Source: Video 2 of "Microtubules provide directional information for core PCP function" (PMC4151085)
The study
The authors ask how the polarity of wing epithelial cells is aligned with the axes of the tissue. They study two protein groups, the Fat/Dachsous/Four-jointed system and the 'core' polarity proteins, which include Frizzled and Dishevelled (Dsh), along with the apical microtubules, using fixed tissue, live imaging and mathematical modelling.

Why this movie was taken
It is a live record of Dsh in a living pupal wing at 24 h after puparium formation, viewed through a window cut in the pupal case. The only marker is Dsh::GFP (white on black), which reports Dsh at cell boundaries and in vesicles inside cells. Confocal imaging is at the level of the adherens junctions. It is a single panel; the printed clock (minutes:seconds) runs from 00:00 to 06:55, with images 5 s apart. There is no scale bar in the frames. In the related figure proximal is left and anterior is up; the movie probably has the same orientation, but this is not stated.

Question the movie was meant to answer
Do Dsh::GFP vesicles move within the cells, and if so, how and along what paths?

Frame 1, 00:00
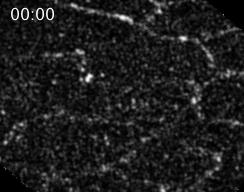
The pupal wing epithelium is a sheet of cells joined at adherens junctions, each polarised along the proximal-distal axis. From other work, Frizzled and the cytoplasmic protein Dsh, which it recruits, gather at the distal side of each cell, facing Vang and Prickle on the proximal side of the next cell, with Flamingo bridging the two. Feedback across these junctions sharpens the asymmetry, and the distal domain later marks where the wing hair emerges. Frizzled vesicles have been seen on microtubules, and Frizzled and Dsh particles move along the proximal-distal axis with a slight distal bias; a subtle plus-end bias of the microtubules in the proximal wing is proposed to direct them (PMC8061702), linking tissue axes to cell polarity. This movie tests whether such vesicles move and by what route.

At 24 h, Dsh already occupies junctions unevenly: boundaries appear as broken, beaded lines with dense clusters, and some stretches are barely labelled. A bright, two-lobed Dsh body lies at the end of a short, beaded transverse boundary, at one corner of the large central cell, probably its proximal end, with smaller puncta around it. At a corner shared by several cells its host cell cannot be told. It could be a vesicle, two touching vesicles, or a junctional cluster; only movement will tell. Most of the fainter cytoplasmic specks are close to noise, so they cannot yet be called vesicles.

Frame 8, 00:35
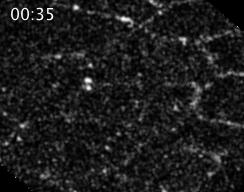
The bright Dsh body is probably a small group of separate vesicles jostling at the cell corner, not yet being carried across the cell. It starts as two lobes, shows three or four at 00:05 as a neighbouring punctum from the transverse boundary closes in, draws into a compact mass by about 00:25, then resolves into two distinct spots by 00:30 that remain apart at 00:35. This favours touching vesicles over one rigid structure, although a remodelling patch of junctional membrane remains possible. From about 00:20 another small punctum sits beside the transverse boundary, just short of the group, so Dsh bodies may collect at this corner. The group has moved little more than its own width, so its units are probably tethered, or tugged locally by motors or growing microtubule ends, without sustained transport. Whether the spots truly detached or merely became resolvable is unclear.

The densest junctional clusters, by contrast, hold their places while fainter stretches flicker near the noise. This fits other work in which Flamingo and Frizzled are stably held in junctional puncta (PMC3094756). A few faint puncta persist over several images in the central cell, so they are probably real, but their displacement is still too small to call a path.

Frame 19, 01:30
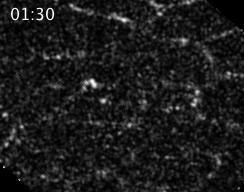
Dsh transport has begun: one vesicle leaves the corner group for the interior of the central cell while another joins the group. The small punctum beside the transverse boundary moves toward the group from about 00:40, so three units line up at 00:45, and it merges or crowds into a wedge with its neighbour by 00:55. The unit at the opposite end peels away at the same time. It can be followed in every image, through a dim spell around 01:00, to about two body-widths off by 01:10; it then pauses and brightens into a distinct punctum by 01:30, displaced toward the presumed distal side. Its unbroken path makes a second vesicle rising into view unlikely, and the dimming probably reflects a shift in depth. The main body creeps only slightly, stretching by 01:20 and lobed again by 01:30. Crowding cannot be distinguished from membrane fusion here.

Farther distally, two much fainter puncta also shift toward the distal side, each by roughly an eighth of the cell's length: one until about 01:10, the other from about 00:50. No comparable proximal run stands out. Several vesicles of different brightness are therefore probably carried the same way, as motors on shared or parallel tracks would do. The densest junctional clusters stay in place, which fits a stable junctional pool.

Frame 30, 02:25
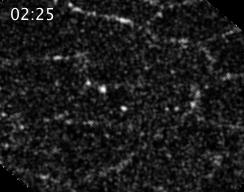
The Dsh vesicle that left the corner group now runs steadily toward the presumed distal side, the clearest sustained transport so far. It barely moves until 01:40, advances through about 02:10 at a pace that would cross the cell in about three minutes, then slows, having covered roughly a quarter of its distance to the distal boundary. The directed path with pauses argues against free diffusion and favours motors engaging intermittently on a microtubule, which is unlabelled here. Ahead of it, a fainter punctum also shifts distally between about 01:45 and 02:20, so the bright vesicle is probably not the only cargo on the move.

The remaining group opens into a row of three units lying close to the line of the central cell's lateral boundary. By 02:00 the leading two have joined into one brighter body, by fusion or close packing, which creeps distally while a smaller unit lags. Because the group started at the corner where that boundary meets the short transverse one, its units could lie in the central cell or its neighbour. A spot nearer the distal boundary hardly moves, so transport is not uniform.

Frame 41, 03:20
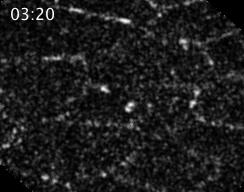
A second Dsh vesicle has now left the group, travelling distally while the first vesicle stalls. By 02:35 the bright body has separated into two; the distal member moves steadily on, draws close to the stalled vesicle by 03:10 and lies beside it at 03:20, having covered roughly a quarter of its distance to the presumed distal boundary. The first vesicle barely advances. The joining seen at 02:00 was therefore probably close packing, not fusion.

Two vesicles of the same cell moving so differently rules out drift of the whole cell and fits motors engaging independently. The similar direction suggests a shared microtubule or parallel ones, while the stall may reflect motor release, a track end or a tether. The pair still shows two lobes about one spot's width apart, so neither true contact nor fusion is established, and the moving member shows no sign of stopping.

The member left behind crowds against the trailing unit by 02:45; together they creep distally, more slowly than the released vesicle.

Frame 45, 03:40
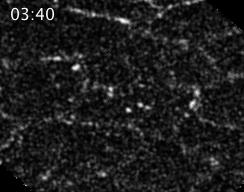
The second Dsh vesicle overtakes the stalled one and keeps travelling distally. Both can be followed separately through the close approach: the mover slides past at about one spot's width to the side without stopping, and the other holds its position, so they are clearly two again by 03:30 and no fusion occurred. A stationary neighbour therefore does not block the path, as expected for parallel tracks, or one track wide enough to pass on, with motors engaging independently on each vesicle. A dimmer third punctum, first distinguishable just ahead of the mover at 03:30, travels the same way and may have risen into focus. The remaining group also creeps distally, its two units swinging crosswise to the travel direction, perhaps because one is held back. Another small punctum moves distally along the opposite lateral boundary, near the cell's proximal end.

In the next cell proximally, near the corner above the short transverse boundary, a diffuse Dsh patch condenses into a bright body and shifts off the boundary between 03:25 and 03:40. This could be Dsh leaving the junction by endocytosis, the presumed source of such vesicles, but a vesicle rising into focus beside it is also possible.

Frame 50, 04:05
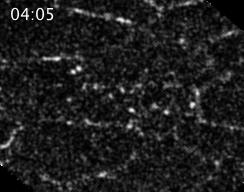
Dsh vesicles are now spreading out along the proximal-distal axis as more of them switch from waiting to directed travel. The leader and the third punctum advance in tandem, at nearly constant spacing, until 04:00. The leader then pauses while the third keeps going, having covered roughly two-fifths of the distance that separated it from the presumed distal boundary at 03:40. Its persistence shows that the third is a genuine vesicle. Matched speeds suggest one microtubule or parallel tracks; the later split argues against a rigid link and against bulk cytoplasmic flow. The stationary vesicle inches distally only late on.

The remaining pair is also parting: from about 03:45 one unit heads steadily distally along the lateral boundary, gaining pace, while the other stays put. This supports the earlier idea that one was held back, probably by a tether or inactive motors.

The body beside the nearby junction resolves into two spots by 03:55, through fission or separation of touching vesicles. It has not moved far, so endocytic origin remains unproven.

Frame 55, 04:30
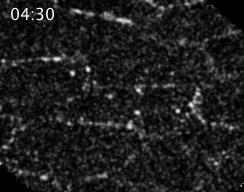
Dsh transport is continuing distally at several speeds at once. The farthest vesicle is the third punctum, which can be followed in every image; it advances slowly until 04:25, then hops ahead by 04:30, covering nearly half its remaining distance to the presumed distal boundary. Arrival and delivery are not yet seen. The paused leader disappears in place by 04:10, probably by leaving the focal plane.

The released unit of the remaining pair travels steadily alongside the cell's lateral boundary while its partner stays put. The once-stationary vesicle creeps distally. Such mixed behaviour fits independent, intermittent motor engagement, perhaps on parallel microtubules, and the held partner may still be tethered.

Beside the nearby junction, one of the two spots moves distally, fast at first and then slower, while the other barely moves. They are therefore separable vesicles, although an earlier fission remains possible. The moving one reaches the line of the short transverse boundary by about 04:15 and lies on its distal side by 04:25. A vesicle would not be expected to pass between cells, so it may lie at a different depth beneath a sloping membrane, which leaves its host cell uncertain.

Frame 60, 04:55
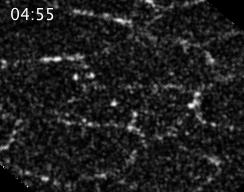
The leading Dsh vesicle reaches the distal boundary, the first candidate delivery in this movie. It makes a fast final run, is still just separable at 04:40, and from 04:45 cannot be told apart from the bright junctional cluster. The cluster looks stronger afterwards, but junctions at the proximal end brighten by a similar proportion, so a change of focus is enough to explain that. Fusion would add Dsh to the distal domain; docking beside the cluster, or simple overlap, would look the same.

Behind it, transport stays uneven. One vesicle creeps obliquely, more sideways than distally. The vesicle beside the lateral boundary fades by 04:40–04:45, lost to focus or absorbed. Another slips back proximally by about its own radius until 04:50, and Dsh signal links it to the adjoining junction by 04:55, so it may be tethered there.

Near the other junction, the short transverse boundary is now clearer. One spot hugs its distal side while the other stays on its proximal side. Since both came from one body on the proximal side, their present positions do not show that they began in different cells.

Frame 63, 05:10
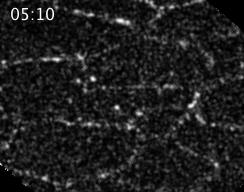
Dsh transport is now slow and mostly distal. The vesicle that Dsh signal had linked to the adjoining junction comes free: the bridge weakens as the vesicle moves distally through 05:10. This fits release from a tether, although the bridge may only have been faint neighbouring puncta. The vesicle behind it keeps creeping distally and obliquely toward the far lateral boundary, in small unequal steps, as expected if its motors engage only intermittently. Nearby junctional clusters hold their places, so tissue drift cannot explain either movement.

Near the other junction, the transverse boundary is clearest at 05:05, running between the two vesicles. It separates them now, but one of them has already passed its line, so a separate host cell for each is not established. The proximal vesicle creeps distally and obliquely toward the corner at each step, while the distal one slides more slowly along the boundary.

At the distal boundary, the bright cluster persists and no vesicle re-emerges, which is compatible with delivery but does not prove fusion.

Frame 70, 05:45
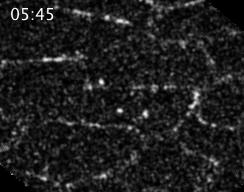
Dsh vesicles still take turns moving distally, and the second pair now rounds the corner at the end of the short transverse boundary. The vesicle proximal to that boundary advances obliquely until it meets it by about 05:20, then is harder to separate from junctional Dsh as it creeps through the corner. By 05:45 its track lies slightly distal to the boundary, on the line of the central cell's lateral boundary, where the earlier group also moved. Its path is unbroken, so it has probably passed the corner beneath or along the junction; docking there remains possible.

Its partner on the distal side holds still until 05:20, then moves steadily distally. This is its clearest sustained run so far, and it widens the evidence for transport beyond the vesicles of the first group.

In the central cell, the freed vesicle also pauses, dims around 05:30–05:35, probably as it shifts in depth, then returns bright and farther distal by 05:45. The vesicle behind it barely creeps. Such staggered starts, beside stable junctional clusters, favour intermittent motor engagement over flow.

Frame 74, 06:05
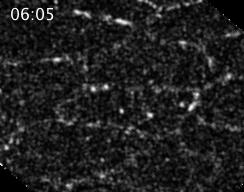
Dsh vesicles near the other junction are still in transit. The proximal one separates cleanly from junctional Dsh by 05:55 and keeps moving distally through 06:05. Its partner moves the same way while angling onto the line of the central cell's lateral boundary. Both now lie distal to the faint transverse boundary, along a route that lies within about a spot's width of the one taken earlier by the first group. Their spacing stays nearly constant, which suggests shared or parallel tracks, although the proximal one mostly waits until 05:55.

In the central cell, the freed vesicle creeps steadily distally while the one behind it covers less than half that distance, again fitting independent motor engagement.

At the distal boundary, a Dsh punctum appears just inside the cell by 06:00, faintly from 05:55, and stays there at 06:05, separate from the bright cluster. It could be a docked vesicle letting go, membrane leaving by endocytosis, or a vesicle rising into focus. It leaves the first delivery less certain.

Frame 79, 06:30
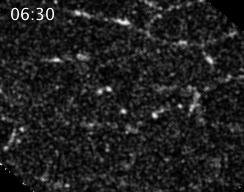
Distal Dsh transport continues slowly, with each vesicle moving at its own pace. Near the lateral boundary, the rear member of the pair advances steadily while the front one moves less than half as far and has nearly stopped by 06:25. The gap narrows without contact, so their earlier constant spacing did not reflect a rigid link. In the central cell, the freed vesicle creeps distally, slowing by 06:25, while the one behind it barely moves, still consistent with intermittent motor engagement.

A faint Dsh streak links the freed vesicle toward the punctum inside the distal boundary at 06:25, and its nearer part is brighter at 06:30. It could be a membrane tubule or small vesicles on a shared track, but it is close to noise.

That punctum persists almost motionless, so it is a real Dsh body, probably docked or tethered. The junctional cluster beside it dims after 06:20, but junctions at the proximal end dim over the same period, so a focus shift is more likely than Dsh redistribution. Delivery there remains unproven.

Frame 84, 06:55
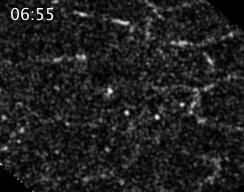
Dsh vesicles are still creeping distally as the movie ends, and two are bunching up again. Near the lateral boundary the front vesicle hardly moves while the rear one closes the gap, swings to its side and dims after 06:45. By 06:55 one bright body with a faint tail remains. Fusion, close packing or loss of the rear vesicle from focus could explain this, and the earlier pair that came close and parted again argues for caution.

In the central cell the freed vesicle and the one behind it both inch on by about a spot's radius, close to the limit of what can be resolved. The streak breaks up by 06:40 and fades, so a stable tubule is unlikely.

The punctum inside the distal boundary stays separate, and the adjacent junctional Dsh brightens and dims repeatedly, so its earlier dimming was probably flicker or focus.

Overall, the movie shows intermittent, independent vesicle movement, predominantly toward the presumed distal side. Motor transport on microtubules fits but is not shown, and delivery to the junction remains unproven.

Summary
Wing epithelial cells concentrate Dsh at particular junctions, and other work places Frizzled and Dsh on the distal side. Directed vesicle traffic could help align this asymmetry with the tissue axis. Here, densely labelled junctional Dsh clusters stay largely in place while bright Dsh vesicles travel between them. A vesicle group jostles at a cell corner, where a short transverse boundary meets the central cell's lateral boundary. One vesicle leaves it from about 00:45, pauses, then runs distally, mainly from 01:40 to 02:10; a second leaves by 02:35 and passes the stalled first around 03:20. Fainter puncta also shift distally between about 00:25 and 02:20. From 03:25, a Dsh body condenses near the same transverse boundary and resolves into two vesicles, which cross the line of that boundary at different times and follow much the same route as the first group, most clearly after 05:20. One vesicle reaches distal junctional Dsh and disappears against it by 04:45, but the cluster gains no more signal than a distant junction does, and a punctum just inside that boundary from 06:00 leaves delivery uncertain. Vesicles are still creeping distally at 06:55. Motors engaging intermittently on microtubules would explain this, though neither is labelled.

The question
Dsh::GFP vesicles do move, and the movie shows this clearly. Movement is stop-and-go, at different speeds for vesicles close together, and mostly toward the presumed distal side; the frames at 01:40–02:10, 02:35–03:40, 03:30–04:45 and 05:20–06:05 show it best. The fastest runs would cross the cell in about three minutes, the late creeping in nearly ten. The only proximal displacement followed is a brief slip at 04:30–04:50. The tissue hardly shifts along this axis, and independent pauses argue against bulk flow. A distal bias agrees with other work on Dsh vesicles (PMC4810745, PMC8061702), but too few vesicles are seen here to measure it.

The paths are answered only partly. Vesicles follow roughly parallel, slightly oblique proximal-distal routes, some along a lateral boundary. Microtubule tracks are not visible, orientation is assumed, few vesicles can be followed, and neither endocytic origin nor junctional fusion is established. Focus changes also obscure some vesicles, and those near the corner cannot be assigned to a cell.

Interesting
First, vesicles appear to reuse routes: the second pair follows the first group's path along the lateral boundary within about a spot's width, and the vesicle ahead ends on the line taken by the first vesicle at 02:25. A lasting microtubule or bundle could explain this. Confidence is moderate, because vesicles are few and the junction itself could guide them. Imaging Dsh with a microtubule label, then depolymerising microtubules, would test it.

Second, one vesicle overtakes a stalled one at close range (03:05–03:30) without stopping or fusing, so a halted cargo does not block its neighbour. Parallel tracks would allow this. Confidence is high for the passing, low for the cause. Faster volumetric imaging with a microtubule label would show whether the two use separate tracks.

Third, a punctum sits just inside the distal boundary from 06:00 to 06:55, so docking or fusion, rather than travel, may limit delivery. Confidence is low, because it could instead be leaving the junction. Photoconverting single vesicles, and separately junctional Dsh, would reveal the direction of transfer.

